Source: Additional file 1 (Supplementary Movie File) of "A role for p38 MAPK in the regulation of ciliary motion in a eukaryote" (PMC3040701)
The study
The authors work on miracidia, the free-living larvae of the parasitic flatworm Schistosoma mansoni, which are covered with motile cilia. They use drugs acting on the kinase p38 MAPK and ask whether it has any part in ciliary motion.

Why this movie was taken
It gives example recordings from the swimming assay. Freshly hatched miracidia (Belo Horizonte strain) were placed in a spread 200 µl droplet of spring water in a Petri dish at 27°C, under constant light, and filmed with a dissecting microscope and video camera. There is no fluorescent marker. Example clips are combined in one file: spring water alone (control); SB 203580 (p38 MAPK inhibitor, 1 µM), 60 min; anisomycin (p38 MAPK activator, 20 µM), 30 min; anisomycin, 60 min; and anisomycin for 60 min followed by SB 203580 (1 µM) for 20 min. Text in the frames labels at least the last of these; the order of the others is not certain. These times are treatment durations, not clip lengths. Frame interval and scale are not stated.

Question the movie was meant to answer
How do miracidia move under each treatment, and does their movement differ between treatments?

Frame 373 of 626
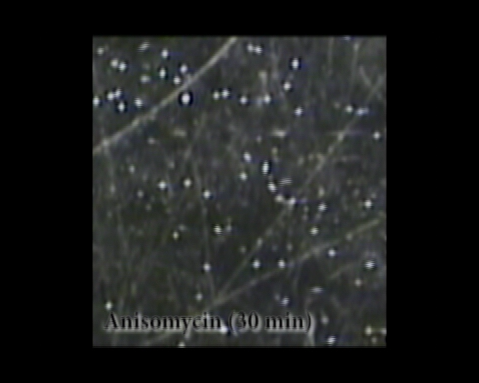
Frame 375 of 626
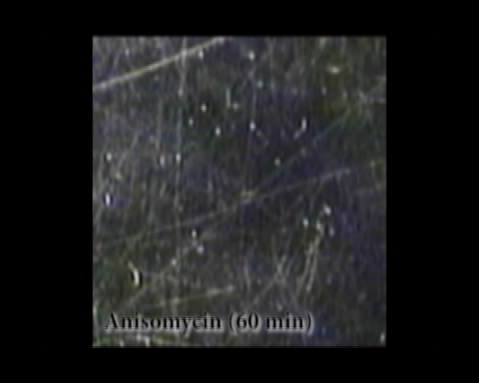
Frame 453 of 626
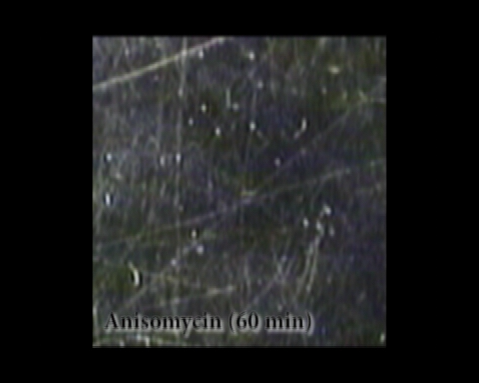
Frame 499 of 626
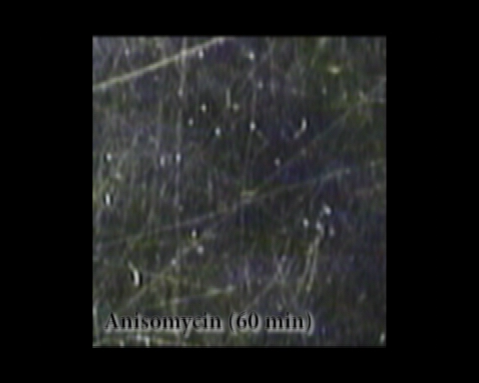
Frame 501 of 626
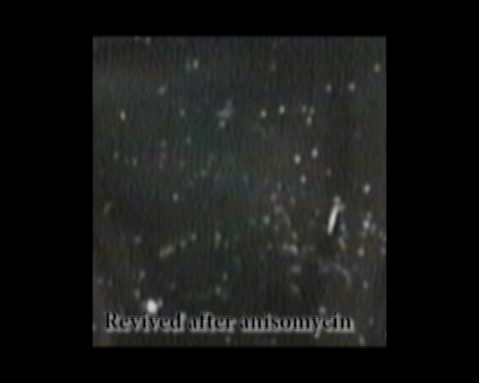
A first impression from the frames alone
Propulsion is lost in every visible larva after 60 min in anisomycin, although many still swam at 30 min. Seen: over about 124 frames no body visibly shifts against the scratches, the right-hand cluster keeps its spacing, no swimmer enters, and the curved body neither straightens nor turns. In the 30 min clip many larvae were still travelling several body lengths. Inference: a partial effect becoming an apparently complete stop suggests a threshold, or a signal that builds up until axonemal dynein no longer drives a useful beat. No bending is seen either, so nerve or body-wall muscle may also be silenced. Anisomycin also activates JNK and blocks protein synthesis, so p38 is not isolated here.

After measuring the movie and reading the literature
Anisomycin stops miracidia swimming within an hour
After an hour in the drug anisomycin no bright body in this one field swims, although only 4 to 13 of the still spots look like larvae, one faint speck glides on, and the source paper already reports and plots the stop.

Miracidia swim with cilia, and anisomycin slows them. The first reader saw nothing move in the 60 min clip and inferred a threshold or a build-up of signal.

What goes against the wording comes first. Of 122 static peaks in the clip, only 4 match the brightness, size and shape of larvae seen swimming at 30 min, and 13 do so if half the brightness is allowed. Most still spots are therefore probably marks or debris, and 'every visible larva' can mean only 4-13 candidates in one field. One dim speck also crosses 32 px at 0.27 px/frame, about a tenth of control speed, and two neighbouring features creep half a pixel. The speck is more likely drifting than swimming, but a weak swimmer is not excluded. A dim, fast object would have been missed.

What stands is the absence of bright swimmers. The video is live and steady. The detector finds 0 bright mobile bodies per frame at 60 min, about 30 at 30 min, 47-71 in control and 8-22 in the revived clip, depending on threshold. Bright artificial movers were recovered 6 of 6 at each of five speeds. The curved body and the measured cluster members did not shift, although neither is proven to be a larva.

The source paper already reports this stop in its abstract, text and movie legend and plots it in Fig. 4B, from 30 miracidia per point. The curve falls gradually, so a population threshold is not supported; the apparent jump comes from seeing two time points. My 30 min to control speed ratio, 0.24, agrees with the reported 80% fall if magnification and frame rate are equal. Methods give about 10 miracidia per sample, fewer than the clips show, so these clips may not be the measured samples.

Cause and mechanism are untested by the movie. Phospho-p38 rises by 15 min and by eye is no stronger at 60 than at 30 min; at 30 min it lies at the ciliated surface. This fits p38 involvement but not a build-up of p38 phosphorylation. Recovery after SB 203580 or simple dilution argues against death, yet does not single out p38. I found no JNK or protein-synthesis control in the passages searched, so the reader's caution is fair. Bending, muscle and nerve cannot be judged at this resolution.

Verdict: a real effect, overstated for this clip, and the paper's own headline. Low interest.

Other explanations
1. Many still spots are debris, dish marks or egg shells, and few larvae are in the field. Test run: only 4-13 of 122 static peaks look larva-like, fewer than the about 30 mobile bodies per frame at 30 min. So this is true of most spots (about 0.9). That there are no stilled larvae at all in the field: about 0.15. It does not overturn Fig. 4B.
2. Frozen or repeated frame. Rejected: no identical frames, and a speck moves. Below 0.01.
3. Death. For: not excluded for individual bodies in this clip. Against: reported recovery and movers in the revived clip, though many bodies there stay still. About 0.05 for most larvae.
4. JNK, ribotoxic stress, translation block or energy failure contributes. No test available in the movie or the passages searched. About 0.4.
5. Early shedding of ciliary plates. Fig. 5B shows faster loss at 2 h, in salt medium. Against: swimming recovers within 20 min. About 0.05.
6. The speck is a slow swimmer. For: 0.27 px/frame lies within the slow 30 min range (10th-25th percentile 0.24-0.37). Against: far dimmer than the movers; no mover with peak below 12 was found at 30 min or revived, although noise was higher there. Passive drift about 0.75, swimmer about 0.25.

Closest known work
PMC3040701 (opened; text in passages, all figures): the source and the nearest result. Same: the stop at 60 min after partial slowing at 30 min. Different: it measures seven time points and shows a graded fall. Nothing of substance is left as new; only the one drifting speck and the small number of larva-like bodies in the clip.
PMC4055629 (opened, passages): PKC and ERK in S. mansoni; its stated movement effects concern adult worms. No anisomycin passage was found.
PMC3480373 (opened, passages): p38 and SB203580 in barnacle larval settlement; different animal, no ciliary arrest in the passages.
PMC6353789 (search abstract only): Smp38 knockdown in schistosomula and adults; not miracidial swimming.
PMC12729296 (search abstract only): anisomycin blocks translation and activates stress pathways in PC12 cells; supports the specificity caution.

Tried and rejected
Frozen clip: rejected. Camera drift: 0.00 px. Raw nearest-neighbour tracking gave 7 of 114 tracks at 60 min with range above 4 px (maximum 5.1), probably hops between dish marks, and biased control and SB speeds; replaced by median-subtracted tracking. In-place spinning: static bright bodies show no excess flicker at 60 min (59 spots, maximum MAD 1.43). Larva-likeness filter: run, and it went against the claim's 'every visible larva' (4-13 of 122). Injected movers: recovered except dim fast ones and the dimmest at 0.05 px/frame. Conversion to mm/s not attempted: no scale or frame interval.

